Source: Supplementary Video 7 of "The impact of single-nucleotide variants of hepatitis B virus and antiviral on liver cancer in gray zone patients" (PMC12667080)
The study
The authors follow chronic hepatitis B patients for liver cancer and, in cultured Huh7 human hepatoma cells, express hepatitis B virus (HBV) plasmids, wild type or carrying variants in the pre-S/S region, to examine mitochondria and metabolism.

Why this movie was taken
It is one of nine live-cell movies comparing cells given empty vector, wild-type HBV or mutant HBV. This one is most likely Huh7 cells transfected with the wild-type genotype B clone D347. MitoTracker Red (red) labels mitochondria; no other marker is shown. Single panel, confocal fluorescence time-lapse. The printed clock runs from -799 to 150 s, with about 20 distinct images, so roughly 50 s apart; the meaning of time zero is not explained. The legend for the series instead states 50 frames at 2-min increments. Scale bar 10 µm.

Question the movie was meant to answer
What shape are the mitochondria in these cells, and how do they move or change over time?

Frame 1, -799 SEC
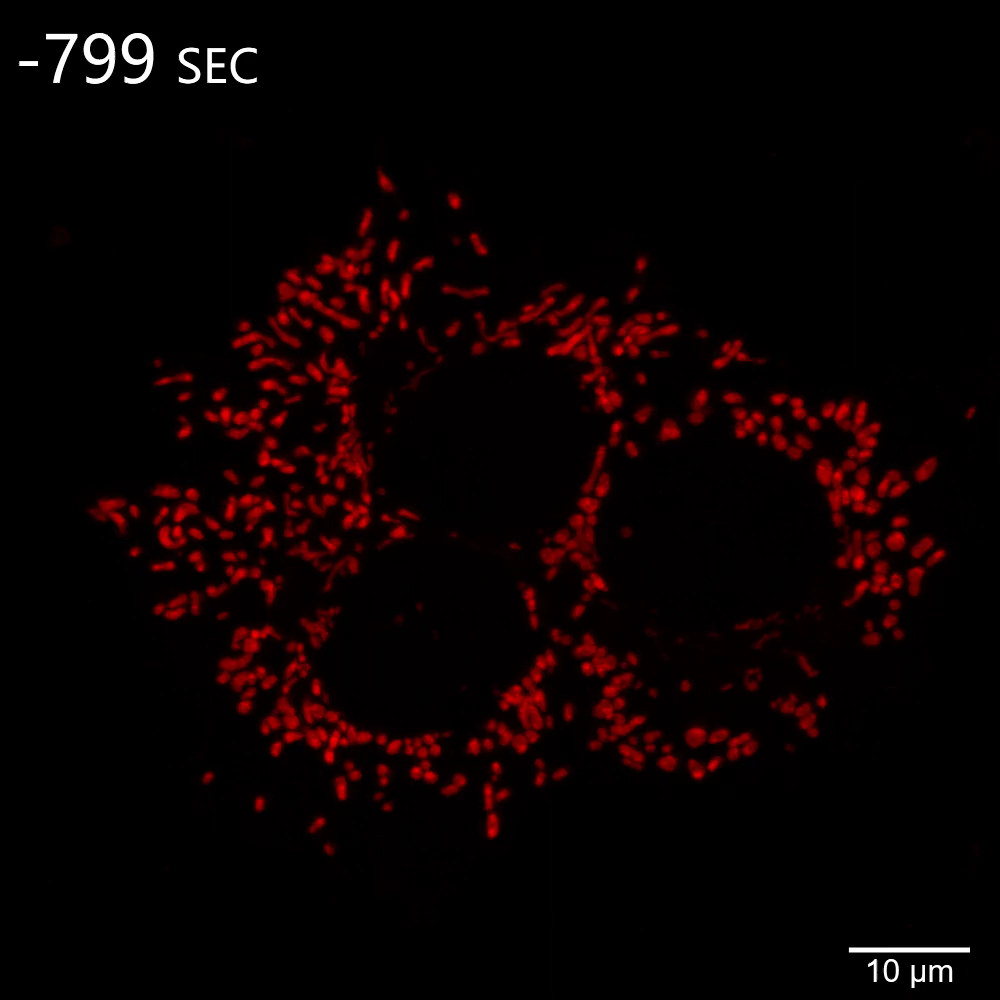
These hepatoma cells carry their mitochondria as hundreds of mostly separate short rods and spheres instead of a connected tubular network. MitoTracker Red enters mitochondria driven by their membrane potential, so the bright filling suggests they were polarised when loaded, though retained dye is a poor gauge of potential afterwards. The mitochondria crowd around three large unlabelled areas, almost certainly nuclei, and thin out toward the periphery; without a membrane marker, three touching cells and one multinucleate cell cannot be told apart.

In mammalian cells generally, mitofusins and OPA1 fuse mitochondria, DRP1 divides them, and kinesin and dynein carry them along microtubules. Other work links HBV, particularly its X protein, to DRP1-driven fission and mitophagy. The movie asks whether cells probably expressing wild-type HBV show such a shift in shape or movement.

Now the balance appears to favour fission: most mitochondria are about 1–2 µm long, with a few rods of 3–4 µm above the upper nucleus. Around the right-hand nucleus they are plumper and rounder, perhaps mildly swollen, so the state differs by region. Some short profiles may be tubules cut by the optical section, and without the empty-vector cells, fragmentation cannot be attributed to HBV.

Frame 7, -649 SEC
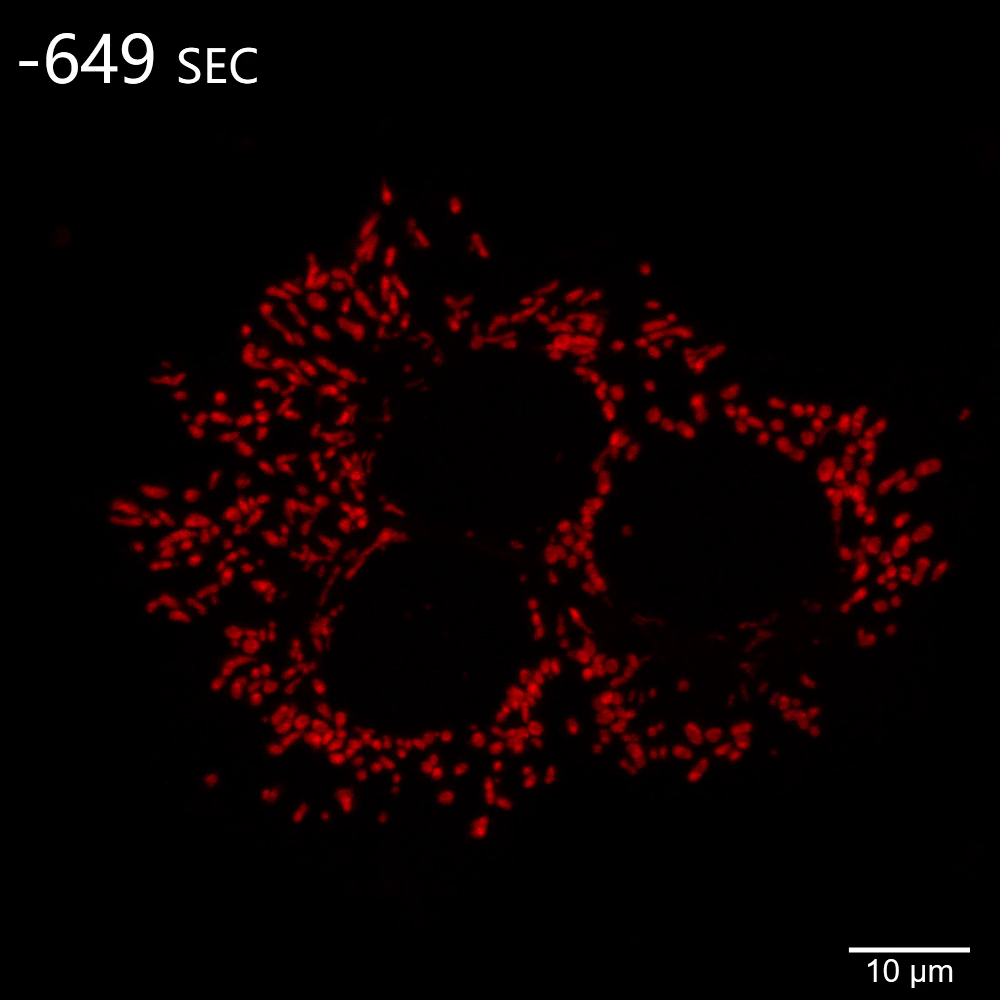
The mitochondria keep rearranging locally without a shift in their overall form: after 150 s they are still mostly short and separate. The population left of the nuclei is reshuffled enough that most individuals cannot be followed at about 50 s sampling, whereas the plump ones beside the right-hand nucleus largely hold their places. That regional difference may reflect weaker microtubule transport or tighter tethering there.

The isolated rod above the upper nucleus bends, then gives way to a small branched profile, which could be fusion with a neighbour or simple overlap. Thin mitochondria line up along the upper-left edge of the lower nucleus, forming a thread-like row several micrometres long, so some elongated forms persist; end-to-end fusion, alignment on microtubules or entry into the focal plane could each produce it.

The outermost mitochondria at the left tip shift inward by 1–2 µm while the nuclei stay put. This net movement is far slower than typical motor-driven runs, suggesting brief, reversing transport or slight retraction of the cell edge.

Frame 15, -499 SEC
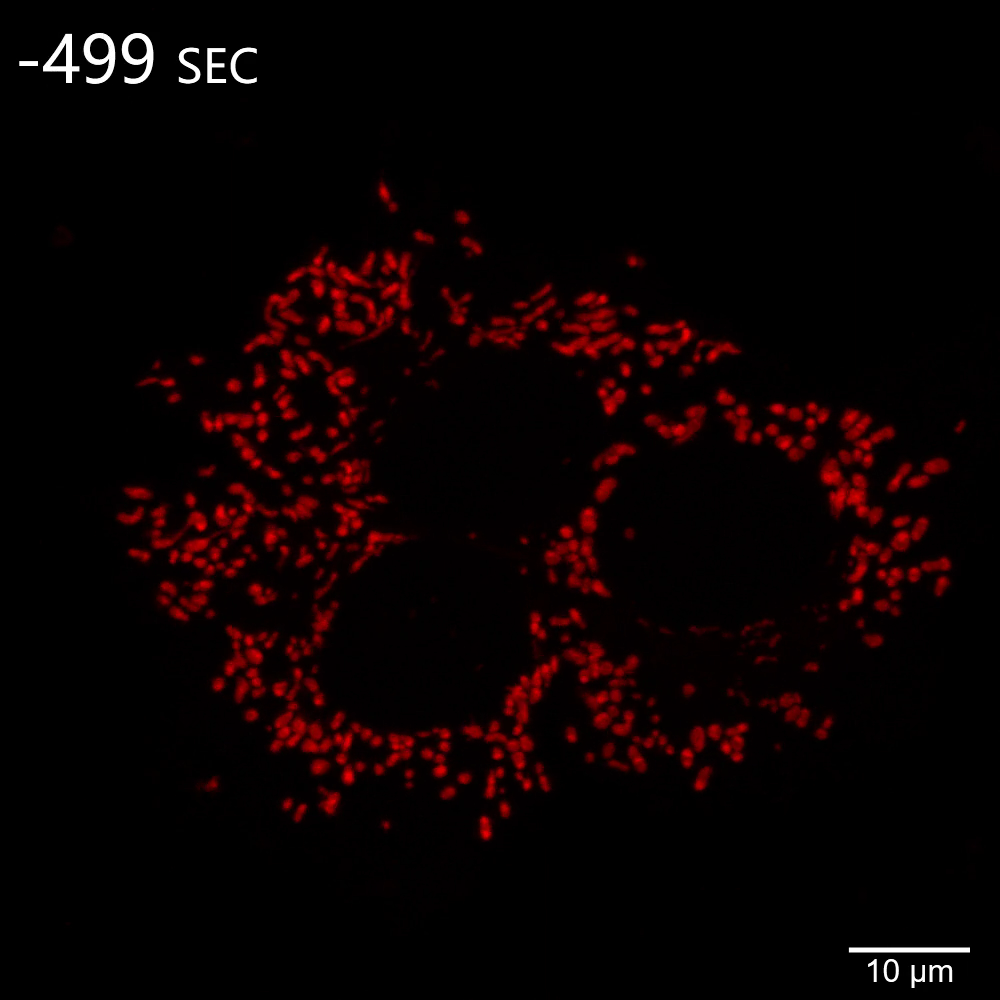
The mitochondria continue to be moved and regrouped while most stay short and separate, with no clear net drift toward fusion or fragmentation. At the upper left, rods that extended outward withdraw about 2–3 µm over the interval and pack into a denser cluster, while a mitochondrion at the outer tip stays near its place. A small group on the left flank moves outward by roughly 1 µm. These opposing local movements fit bidirectional microtubule transport better than the general edge retraction I considered earlier.

The thread-like row beside the lower nucleus breaks into shorter profiles, and the bead chain between the upper and right-hand nuclei opens gaps. Both were probably at least partly rows of neighbours rather than stable tubules, though fission or movement out of the optical section would look similar. The branched profile above the upper nucleus becomes hooked, then branched again, so contact without lasting fusion remains plausible. Staining shows no obvious overall loss, giving no sign of widespread mitochondrial failure.

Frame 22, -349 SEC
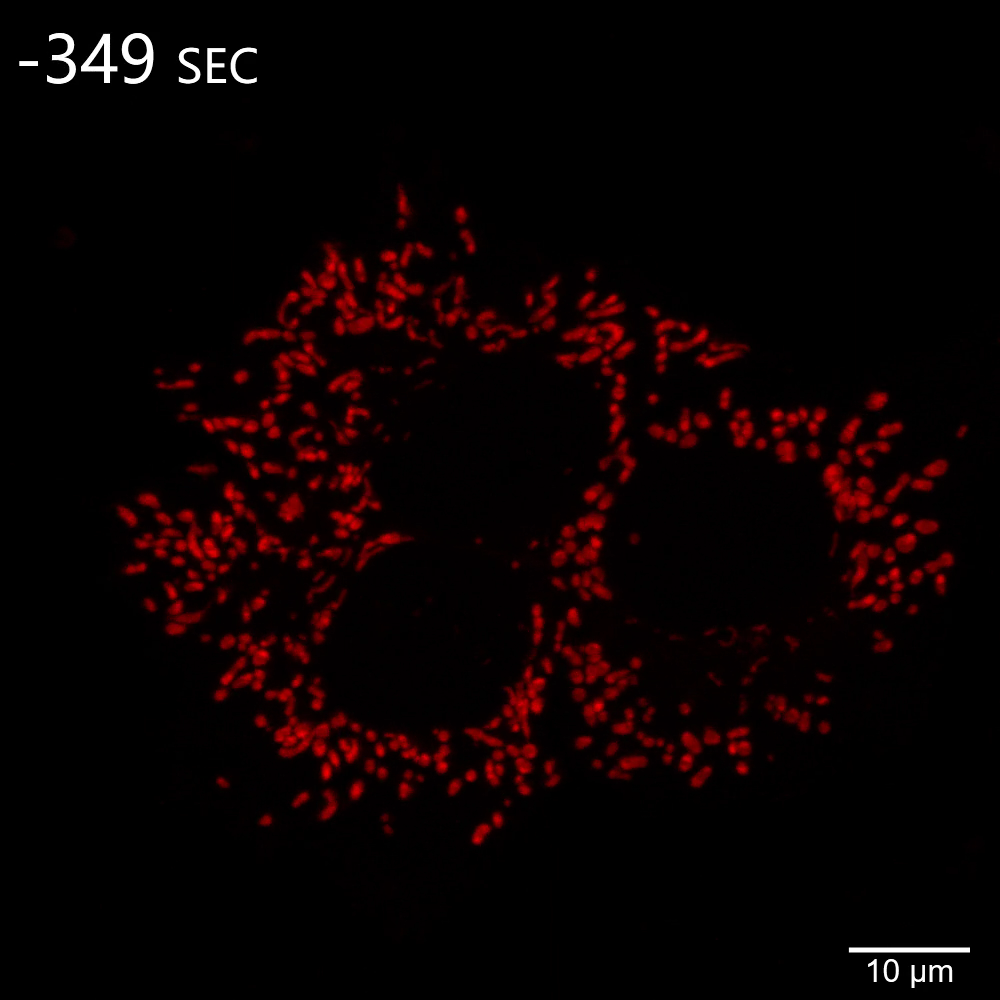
The mitochondria keep changing neighbours while most stay short and separate, so this interval again shows mainly redistribution. At the upper left, the dense cluster loosens and short mitochondria spread into the gap above the upper nucleus, reversing part of the earlier packing. Farther along the upper edge, a round peripheral mitochondrion slides about 4 µm along the cell margin toward that cluster in roughly 100 s, then steps back by a little under 1 µm. Its identity is uncertain between samples, but an average of about 0.04 µm/s followed by a reversal is compatible with motor transport broken by pauses, on a track running along the edge more than toward the nucleus.

Mitochondria between the upper and right-hand nuclei draw into a file along the upper nucleus. The gaps I noted there partly close, supporting a flexible row of neighbours over a single dividing tubule. Above the upper nucleus, stacked rods rearrange into a hooked profile; bending, overlap or end-to-end fusion could produce it.

The slender mitochondria where the upper and lower nuclei meet persist, as do the plump ones beyond the right-hand nucleus, so regional differences outlast the local movements.

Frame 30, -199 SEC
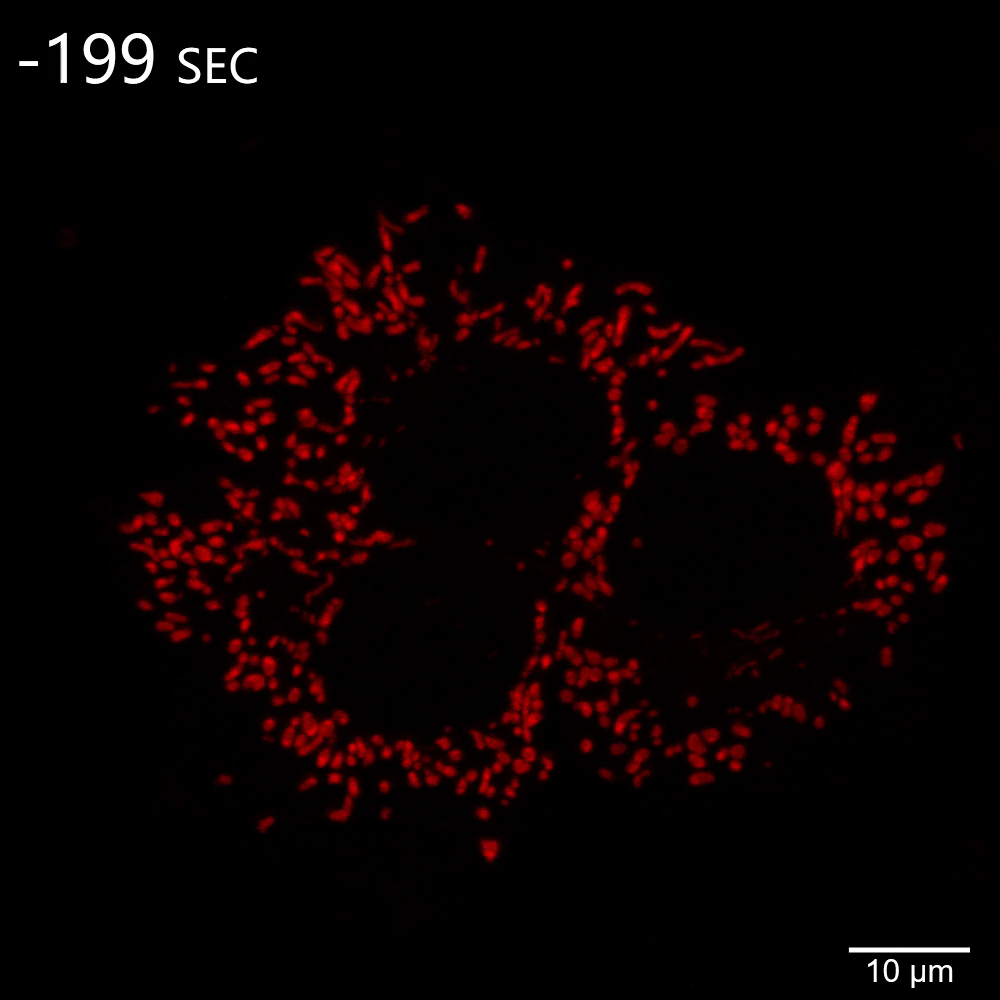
The mitochondria remain a mostly short, separate population, but some elongated forms prove transient. Beside the upper-left margin of the upper nucleus, a slender mitochondrion about 4 µm long appears at -249 s; by -199 s only small, clustered profiles remain there. Fission could do this within 50 s, but so could rotation out of the optical section. Where the upper and lower nuclei meet, the lower thread of the slender bundle comes apart in the last 50 s: its middle disappears, leaving a dim piece about 2 µm long, while the bundle's far end barely moves. Fission or tilting of the middle out of the section would both fit, so this bundle is less persistent than my last note suggested.

Above the upper nucleus, the hooked profile gives way to straighter rods, which favours bending or overlap over a stable ring-shaped mitochondrion. At the upper left, rods line up in an outward file, probably along microtubules, while the chain between the upper and right-hand nuclei holds. Dim, thread-like mitochondria below the right-hand nucleus probably lie partly out of focus, so a single section may miss some longer tubules.

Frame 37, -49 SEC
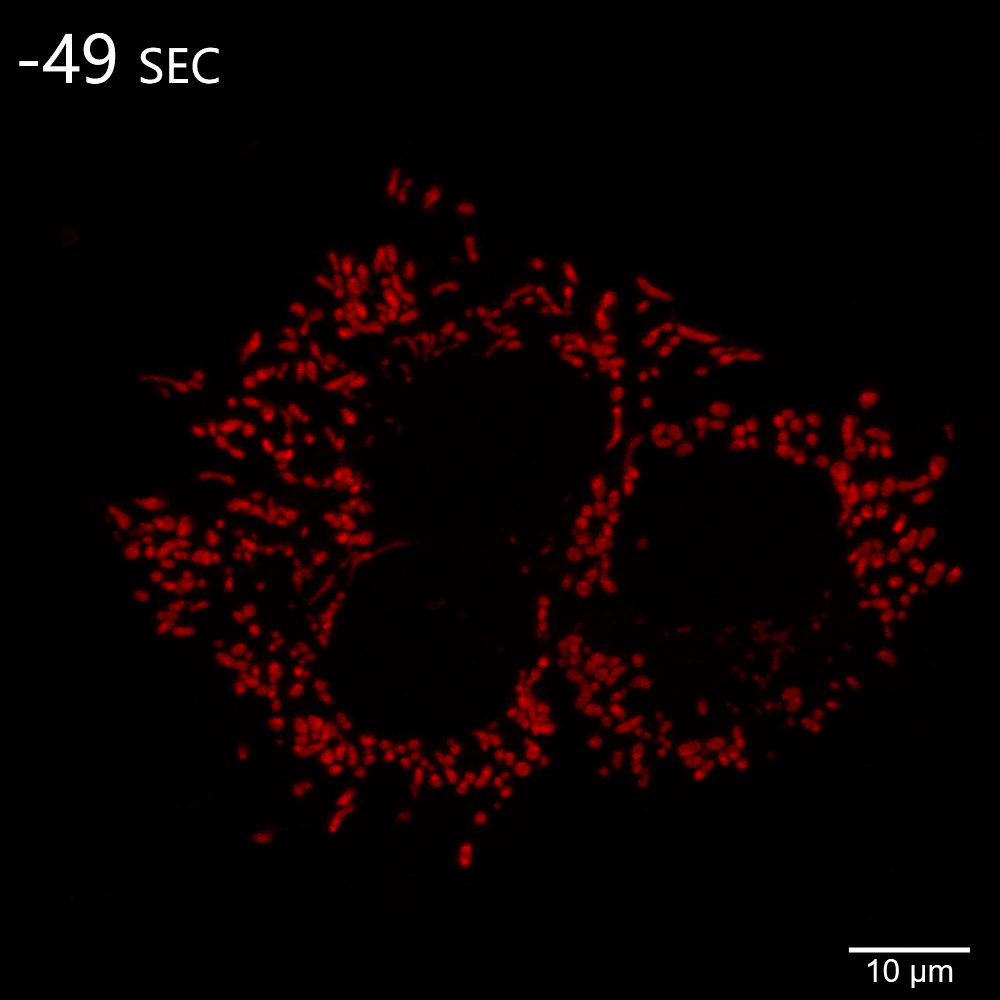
Transport now carries several peripheral mitochondria outward while the population stays mostly short and separate. Short rods at the upper-left edge leave the dense cluster and end roughly 4 µm farther out, with most of that advance in the last 50 s, while the neighbour at the outer tip barely moves. This selective movement fits individual kinesin-driven runs along microtubules better than spreading of the whole edge. Mitochondria at the left tip also move outward by about 1 µm, countering their earlier inward shift.

Between the upper and right-hand nuclei, a branched cluster resolves by -149 s into a slender, curved mitochondrion about 4 µm long, which is still there at -49 s. Straightening, fusion or a turn into the optical section could produce it, and it shows that some longer forms last. Where the upper and lower nuclei meet, the dim piece lengthens from about 2 to 3 µm by -99 s and at -49 s meets the rods at the nuclear margin again. That regrowth fits a thread tilting back into the section, though renewed contact after fission is possible. Above the upper nucleus, short profiles form an arch; end-to-end contact, fusion or overlap could explain it. The plump mitochondria around the right-hand nucleus remain rounded and shift much less, so the regional difference continues.

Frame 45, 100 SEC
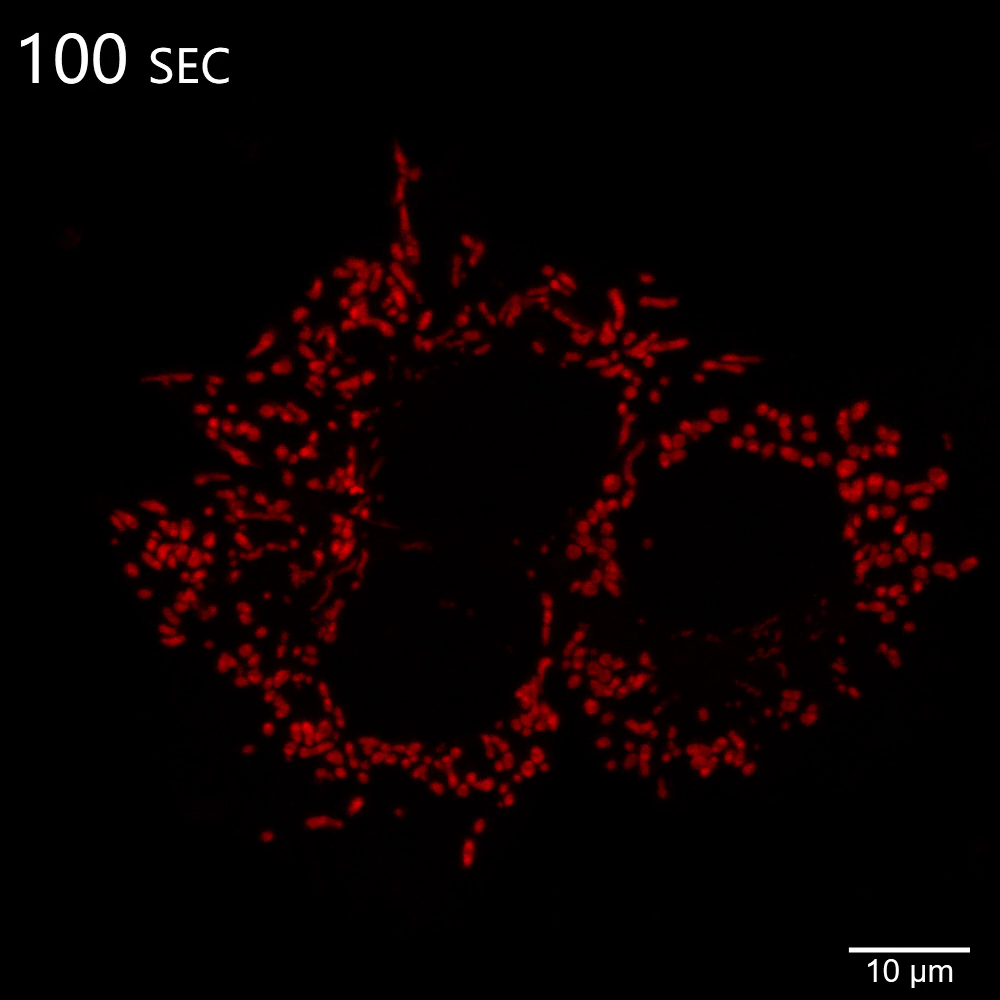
Mitochondria at the upper-left edge now line up in a single file about 9 µm long, linking the dense cluster to the outermost mitochondria. The outer tip advances roughly 2 µm, mostly in the first 50 s, while rods fill the remaining gap of about 4 µm only in the last 50 s. Beside it, two rods meet end to end, bend into a hook and withdraw inward by about 3 µm, and a third leaves its place, probably joining the file. Mixed directions and narrow constrictions along the file suggest separate mitochondria sharing a microtubule bundle, perhaps within a narrowing cell projection, more than one fused tubule.

Where the upper and lower nuclei meet, the thread separates from the marginal rods within 50 s as a single piece about 3 µm long, then blurs and slips about 1 µm farther between the nuclei by 100 s. A second dim thread emerges beside it at 50 s and lengthens. Fission could free the first piece, but the blurring fits a thread leaving the optical section. The arch above the upper nucleus dissolves and partly re-forms, favouring transient contact, while the curved mitochondrion between the upper and right-hand nuclei remains. Most mitochondria stay short, and the plump ones beyond the right-hand nucleus remain rounded and comparatively still.

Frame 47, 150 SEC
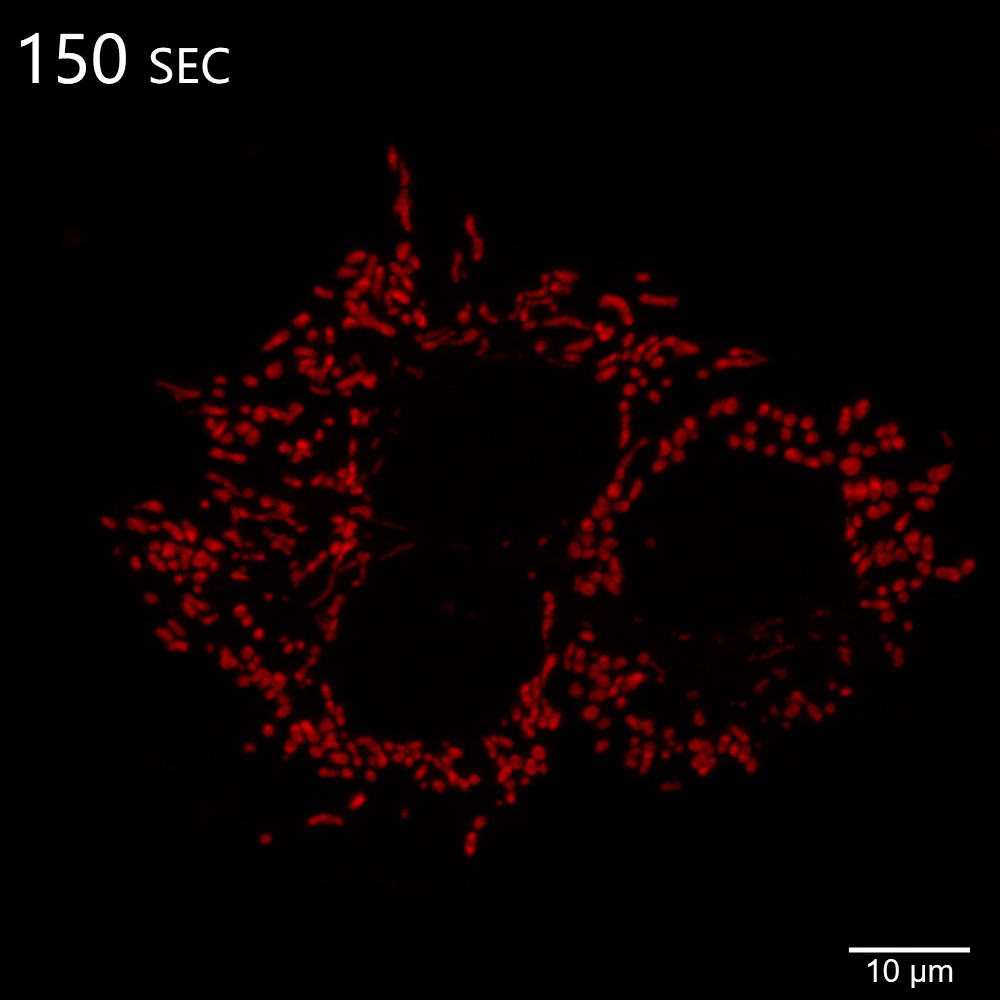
The single file at the upper-left edge comes apart: its outer part stays in place, but a gap of about 1 µm opens between it and the dense cluster, where rods had bridged it 50 s earlier. That supports separate mitochondria sharing a track over one fused tubule. Beside it, the hooked pair straightens and its tip moves outward by about 1.5 µm, reversing part of its withdrawal, while a slender mitochondrion on the left flank moves inward by about 1 µm.

Where the upper and lower nuclei meet, the upper thread lengthens slightly to about 3 µm, and a sharp thread of similar length lies near the place of the blurred one. A faint fragment also appears farther between the nuclei, so the new thread may be the earlier one tilted back into the optical section or a neighbour replacing it.

Over the full 950 s the mitochondria exchange places and touch, with no net shift toward a network or further fragmentation, and those around the right-hand nucleus stay plump. The curved mitochondrion between the upper and right-hand nuclei has lasted since -149 s, so the short form dominates without excluding longer ones. It looks like a steady state here; whether HBV causes it depends on the empty-vector cells.

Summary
These hepatoma cells kept their mitochondria as a mostly short, separate population, repeatedly repositioned around three nuclei. MitoTracker Red showed rods and spheres mostly 1–2 µm long, with median length and number steady from -799 to 150 s. In mammalian cells generally, fission and fusion set mitochondrial length while microtubule motors move the organelles; these frames show movement better than either membrane event. At the upper left, rods packed inward by -499 s, moved outward by -49 s, formed a file about 9 µm long at 100 s and left a gap by 150 s. This probably reflects bidirectional transport along a shared track. Threads where the upper and lower nuclei meet came and went, probably by crossing the optical section, but a curved mitochondrion about 4 µm long between the upper and right-hand nuclei lasted from -149 s to the end. Mitochondria around the right-hand nucleus stayed plumper, by about 15% in width, and moved less. A faint background spot drifted about 0.9 µm over the movie, at most about 0.25 µm per 150 s, so drift alone does not explain shifts of 1 µm within an interval; the right-hand nucleus shifted by more than 1 µm overall.

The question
The movie answers partly. The mitochondria are predominantly short rods and spheres, slender on the left and plumper around the right-hand nucleus, without an extensive connected network; -799, -499 and 150 s show this lasting form. They move locally, change neighbours and make occasional longer excursions, such as a 4 µm slide along the upper edge between -499 and -399 s and the upper-left runs from -199 to 150 s. No net fragmentation or elongation appears. In the companion movie that file order suggests is the empty vector, many mitochondria are longer, curved tubules: roughly half the stained area lies in profiles over 5 µm, against about a fifth here, although touching neighbours inflate both figures. That agrees in direction with published Huh7 work, where HBV or its X protein fragments mitochondria through DRP1 (PMC3855539), but one field per condition and inferred labels cannot establish an HBV effect. Sampling at about 50 s in one section leaves fission, fusion and individual tracks unresolved. The clocks in two companion movies also step by about 50 s, which does not fit the legend's 2-min interval.

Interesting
First, mitochondria around the right-hand nucleus are plumper and less mobile throughout. This could mean a separate cell with different HBV expression, swelling, or weaker transport. I am fairly confident of the modest width difference and of the lower mobility, and unsure of the cause. Membrane and HBV antigen labels, a ratiometric potential dye and faster tracking would test it.

Second, rods enter and leave a single file at the upper left. They may be supplying a cell projection. I am fairly confident that they redistribute and less so that a projection exists. Tubulin and membrane markers, with brief nocodazole treatment, would test this.

Third, dim threads recur below the right-hand nucleus and where the other two meet, so longer tubules may lie outside this section and fragmentation may be overestimated. Confidence is moderate. Fast three-dimensional imaging would measure their length, and photoactivatable matrix GFP would show whether they share contents.

